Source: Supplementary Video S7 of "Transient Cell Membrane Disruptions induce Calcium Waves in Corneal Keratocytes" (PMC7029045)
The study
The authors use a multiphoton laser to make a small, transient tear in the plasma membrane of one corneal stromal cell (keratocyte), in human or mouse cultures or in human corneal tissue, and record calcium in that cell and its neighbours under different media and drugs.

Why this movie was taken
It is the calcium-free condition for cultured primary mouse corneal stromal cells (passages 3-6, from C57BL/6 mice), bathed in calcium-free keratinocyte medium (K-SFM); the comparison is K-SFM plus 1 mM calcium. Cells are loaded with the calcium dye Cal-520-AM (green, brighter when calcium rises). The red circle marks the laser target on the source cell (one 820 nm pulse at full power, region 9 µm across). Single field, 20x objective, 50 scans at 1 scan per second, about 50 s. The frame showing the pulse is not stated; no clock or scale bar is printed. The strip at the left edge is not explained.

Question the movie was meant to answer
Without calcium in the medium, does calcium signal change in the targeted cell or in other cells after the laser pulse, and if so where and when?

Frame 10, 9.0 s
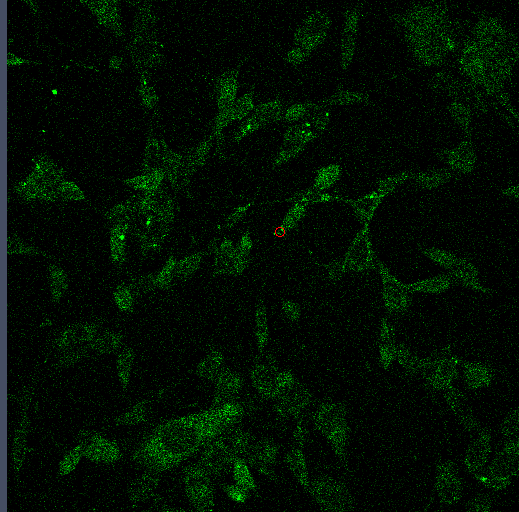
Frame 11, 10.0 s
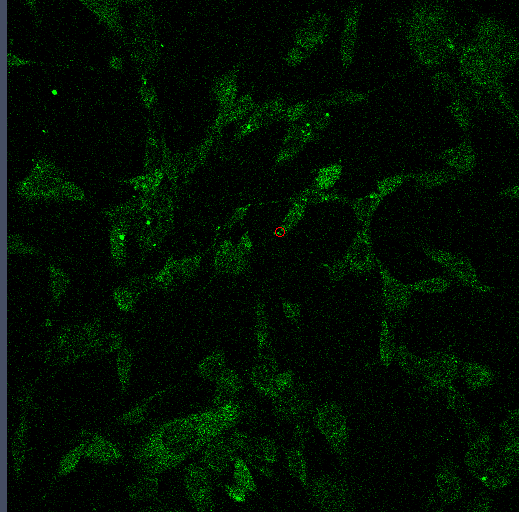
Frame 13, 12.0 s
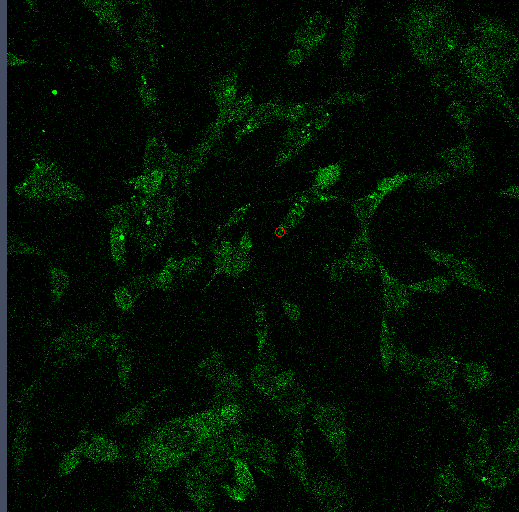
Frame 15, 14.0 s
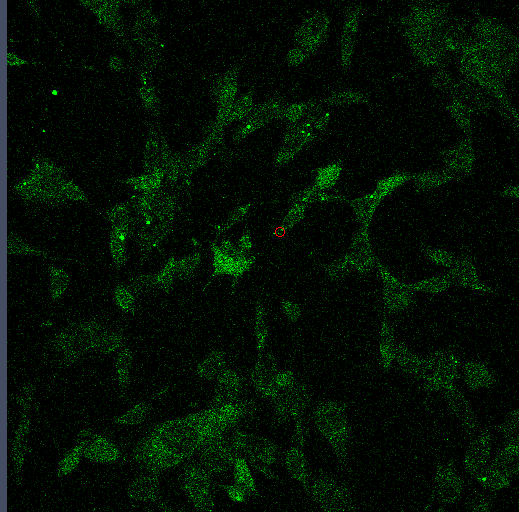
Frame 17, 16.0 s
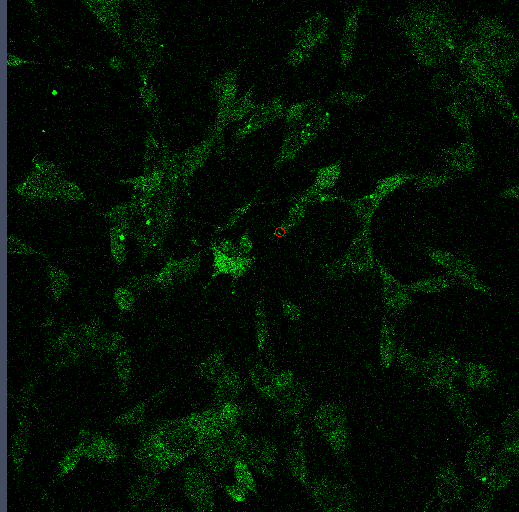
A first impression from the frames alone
Order of recruitment does not follow distance from the wound. Seen: the branched cell's centre (about 80 µm from the target if the circle is to scale) brightens at about 7 s and the first neighbour (about 65 µm) at 8 s, but the cluster (about 45-50 µm) waits until about 12 s. The long spindle cell, about 100 µm away on the cluster's side, follows at 15-17 s. Established: one messenger spreading freely from a point should reach near cells first. Inference: cells may differ widely in receptor sensitivity or IP3 threshold, the signal may be relayed by contact along the crossing process, or flow may carry ATP unevenly. The early responders touch or lie along the crossing process, while the cluster has no visible contact with the targeted cell. Two routes could therefore be working together: contact relay first, extracellular messenger later.

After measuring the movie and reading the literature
Wound signal reaches some far cells first
In one movie of mouse corneal cells without calcium in the medium, the responding cell nearest to a laser wound lit up about four to five seconds after two farther ones; the order is seen, its cause was not tested, and it is clearly repeated in only 2 of 5 other movies.

The cause is untested: nothing in these files separates contact relay from variable cell delay. What is seen is an order. In S7 the branched cell's node rises at 7 s, the first neighbour at 8-9 s, the cluster at 12 s and the spindle at 15 s. They lie about 69-77, 58, 49 and 90 µm from the target. Thus 2 of 6 cell pairs are inverted by at least 2 s. The branched onset is small but far above other cell pixels at that time.

The result is sensitive to how distance is measured. From the nearest edge of the source-cell outline only 1 of 6 pairs is inverted, and by outline-to-centre distance the node and the cluster nearly tie. Using the branched cell's arm, automatic segmentation finds 1 of 8 pairs inverted. Neither four-cell rank correlation is significant. The farther arm cell fires last, as distance predicts. Branched before neighbour is one scan apart and is not relied on.

Inversion is clear in 2 of 5 other movies. In human calcium-free cells, a cell 73 px away rises near 11 s, and one at 45 px on the same side has its main rise at 20-28 s. In mouse cells with calcium, a cell at 108 px rises near 6 s, and cells at 74 and 96 px near 9 s; these were picked from the onset map, so they give no rate. The DMEM movie is ordered by distance (0 of 12 pairs), the apyrase movie nearly so (1 of 19), and the 18α-GA movie is ambiguous.

Variable cell delay is the likeliest explanation, about 50%. Estimated diffusion times are shorter than the delays, and several near cells never respond. Epithelial cells given equal ATP are known to differ strongly. Against it, a simple delay model yields the exact S7 pattern in only 2-8% of fields.

Contact relay stays open at about 25%. Both early cells lie at the crossing process and the branched response runs outward from its node. But no rise was found in 8 process segments, two contact cells first of four has a 1 in 6 chance, and a cell on the same line was silent.

The paper notes that responders often lack obvious connection and shows staggered onsets, without comparing order with distance in what I examined. Figs 2, 4-7 and 9-11 were not opened. The nearest known work is the astrocyte wave with near gap-junction and far ATP phases. What is new is modest: out-of-order recruitment in three corneal stromal movies.

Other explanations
1. Contact relay first, extracellular messenger later (about 25%; untested).
For: 2 of 2 early cells touch or lie at the crossing process; the branched response starts at its node and runs outward; the paper reports Cx43 and that 18α-GA cuts mouse curve area to 39%.
Against: 0 of 8 process segments showed a thresholded rise, though the process is dim and IP3 could pass unseen; two contact cells first of four has chance 1/6; the strip on the same process line stayed silent; 18α-GA leaves responder number unchanged. Those drug data are in DMEM, not calcium-free medium.
2. The signal leaves from the whole source cell or its far end, not the laser spot (about 15%). This makes the neighbour nearest and node and cluster nearly equal by centre; it does not explain the 5 s gap between those two.
3. Flow or out-of-plane geometry (about 9%). Methods mention no perfusion; no flow marker, so untested.
4. Imaging artefact (about 1%).

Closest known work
Nearest: PMC5640625 (opened, passages), astrocytes: rapid gap-junction spread near the stimulus (22.6 µm/s) and slower ATP spread far away (9.3; 9.1 in calcium-free medium). Same: two-route idea, transient waves without external calcium. Differs: cell type, mechanical stimulus. S7 apparent speeds 4.5-12 µm/s. What is left as new: single-cell onset out of distance order in sparse corneal stromal cells, 3 movies.
- PMC4686426 (opened, passages), MCF-10A epithelium: calcium responses to equal ATP vary between cells. Differs: response size, not onset order.
- PMC13738708 (opened, abstract text only), endothelium, single-cell laser injury: carbenoxolone-sensitive first ring, then ATP. Differs: coherent front in a monolayer.
- PMC11023258 (opened, passages), same group, corneal epithelium: no onset order in the passages read.
- PMC5982755 (opened, passages), scratch wound in breast cancer cells: time-dependent spread.
- PMC5913757 (opened, passages): not close.
Searches covered titles and abstracts only, so an unindexed onset-distance plot could exist.

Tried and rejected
- Calcium rise along the crossing process: none in 8 segments, low power.
- Noise as the source of the branched onset: rejected against non-responding cell pixels.
- Duplicate frames, bleaching, line timing: rejected. No registration was run.
- Entry side of the spindle: middle segments first, ends later; no clear side.
- Automatic segmentation: unreliable in S6, where an intensity step between frames 1 and 2 gives many false 1-s onsets; its 27 of 80 inverted pairs there are not used. Hand-placed traces were used for S6, chosen after seeing the onset map, so they show that inversions occur, not how often.
- 18α-GA and apyrase movies as a test of route: one field each, too few late responders.

